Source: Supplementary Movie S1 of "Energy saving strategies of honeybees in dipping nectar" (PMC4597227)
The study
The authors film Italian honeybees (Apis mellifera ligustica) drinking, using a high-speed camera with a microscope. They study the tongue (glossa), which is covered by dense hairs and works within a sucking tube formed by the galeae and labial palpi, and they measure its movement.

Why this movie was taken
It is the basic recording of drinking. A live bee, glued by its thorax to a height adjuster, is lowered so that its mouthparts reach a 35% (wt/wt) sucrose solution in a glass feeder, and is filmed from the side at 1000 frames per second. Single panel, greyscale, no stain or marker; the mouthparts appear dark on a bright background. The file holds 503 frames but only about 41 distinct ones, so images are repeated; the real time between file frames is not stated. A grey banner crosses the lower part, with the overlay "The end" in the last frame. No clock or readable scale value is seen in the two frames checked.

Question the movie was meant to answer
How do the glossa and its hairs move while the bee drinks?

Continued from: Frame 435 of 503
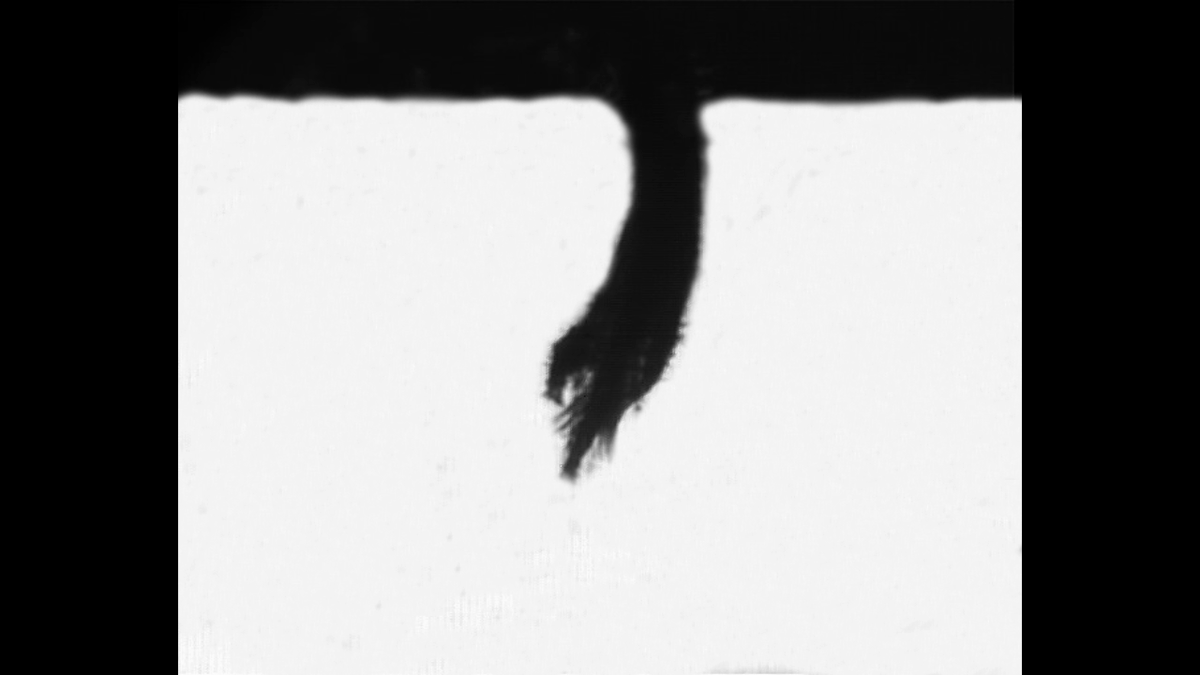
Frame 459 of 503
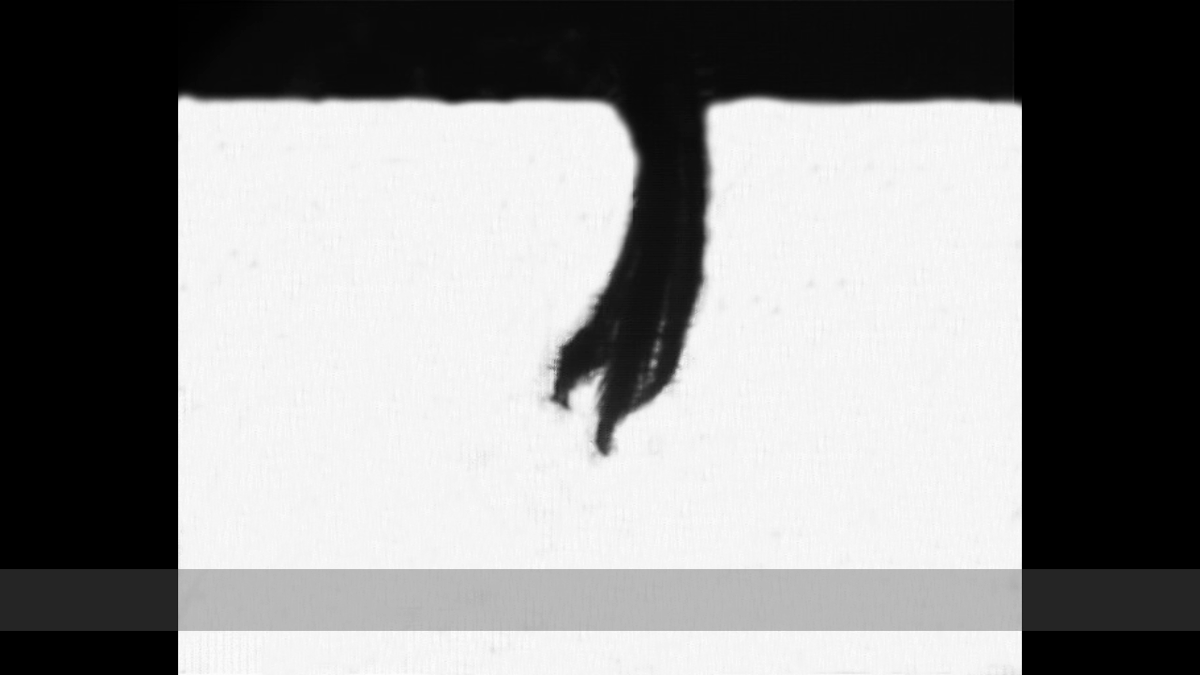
The bee has brought almost all of its glossa into the tube, leaving only a narrow, blunt end in the sucrose, probably the flabellum. The stretch beyond the free blade is about a third shorter, while that blade has moved much less, so the tongue has again slid within its sheath. The tongue's end has also swung away from the free blade to lie against the bristled one, which widens the gap it leaves behind.

The hairs that crossed the gap no longer bridge it, and the bundle on the other flank has gone. A few short hairs lie close along the shaft beside the gap, which fits folding at the mouth, though most may simply be hidden inside. The now smooth tip suggests that overlapping hairs caused its earlier raggedness.

The bristled blade tapers snugly onto the tongue, but a beaded slit of light has opened between them higher up. The beads lie where that blade's row of bristles showed at the start, so they are probably gaps between its bristles. The side toward the free blade stays open, so closure is one-sided. Skipped images could hide a turnaround, so an early new outward stroke is possible, and suction remains unseen.

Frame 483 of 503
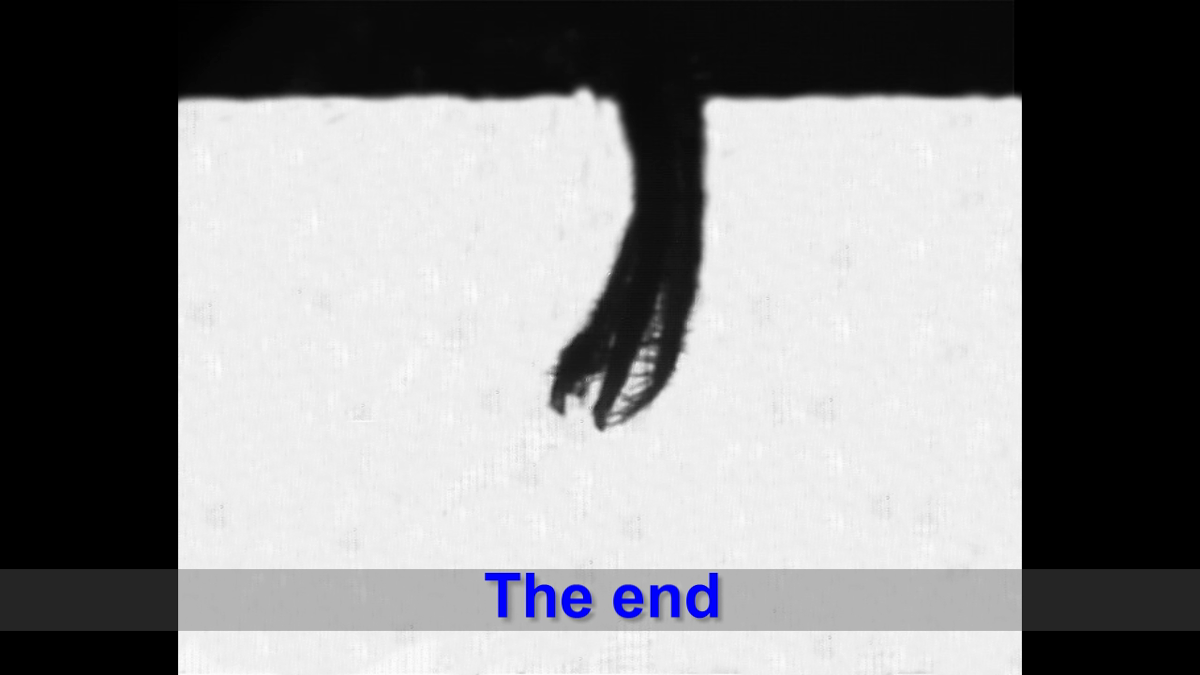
The bee has now withdrawn the glossa almost completely, ending the visible stroke with the tongue close to its starting posture. The narrow end that projected into the sucrose is gone, and the middle prong, probably the glossa, stops about level with the sheath tips. The free blade has dipped only slightly, so most of this is again the tongue sliding inward.

The beaded slit on the other side has widened into a window crossed by many separate fine hairs, confirming that the beads were gaps between hairs. The row matches the bristles seen there at the start, which kept their place on the blade when the tongue first slid out past them. They are therefore most likely the inward-pointing bristles of a galea or palp, and they say nothing about how the glossal hairs are now held. In Apis cerana, bristles are described along the margins of the galeae (PMC13603117).

Such bristles could help retain sucrose in the tube mouth where suction could clear it, but that is a guess: no liquid flow is visible and the mouth stays open. The tongue rose about as far as in the previous interval, so nothing marks a break in the stroke, although skipped images cannot be excluded.

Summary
A honeybee laps by sliding its hairy glossa through a tube of galeae and palps; raised hairs can hold liquid, which the cibarial pump (known from other work) draws inward. This movie shows about one stroke as 21 still images, each held for about 24 file frames, so file frames give order but not real durations.

The glossa starts retracted (frame 1), emerges as a smooth rod (27) and passes out of view at long reach (51). Its hairs lift near the sheath by 75 and along the visible shaft by 99. Matched tufts then indicate that the tongue is already sliding inward by 123; it continues slowly while tongue and sheath sway, with a pause around 195, and is beyond doubt when the probable flabellum reappears (291). The brush keeps opening in this early retraction, growing about a third wider in its middle stretch between 99 and 219, and then holds its width. The open brush enters a nearly stationary tube mouth (315–411), in larger steps from 363, with local hair folding possible late (411–459). By 483 the tongue is almost fully withdrawn. Basal muscles probably drive the stroke; neither muscles nor sucrose flow are visible.

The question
The glossa moves out with its hairs apparently flat, raises them late in extension, spreads them further as it turns back, and draws them in still open. Frames 27 and 51 show the smooth outward tongue, 75 and 99 the hairs rising, 99–219 the widening brush, and 291–387 the raised brush being retracted. This order fits other honeybee work, where flat hairs go out, a brush comes back, and hair erection and tongue movement are out of step (PMC8465255). The movie answers the question partly. It cannot give speed, fix the exact moment of full reach (the tip is hidden, 51–267; the turn lies between 75 and 123), or resolve the tongue's segments. Flat hairs would limit outward drag and raised hairs would carry more sucrose, but neither drag nor load is measured. One bee and one stroke cannot show how regular this is.

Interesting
Hairs near the sheath stand out first (75), before the farther stretch (99), and the brush goes on widening while the tongue is already sliding in. Inward flow should flatten tip-pointing hairs, so the tongue probably holds them up, perhaps through segments that stretch in turn. I am unsure, since twisting or newly exposed hairs could mimic this. Marking segments and filming every millisecond with the tip in view would test it.

The tube mouth stays open beside the free blade, the one without the long row of bristles, through most of retraction (147–435). The bee may load without a tight seal there, or an opening may be hidden or exaggerated by the side view. The gap is fairly certain; its function is not. Two-angle filming with tracer particles would show inflow.

Fine hairs cross the gap on the other side in both retracted postures (1 and 483). They stayed with their blade when the tongue first slid out (1 to 27), so they are most likely galeal or palpal bristles rather than glossal hairs. Whether they filter liquid, hold it or comb the returning brush is a guess. Filming bees with these bristles trimmed would test their role.

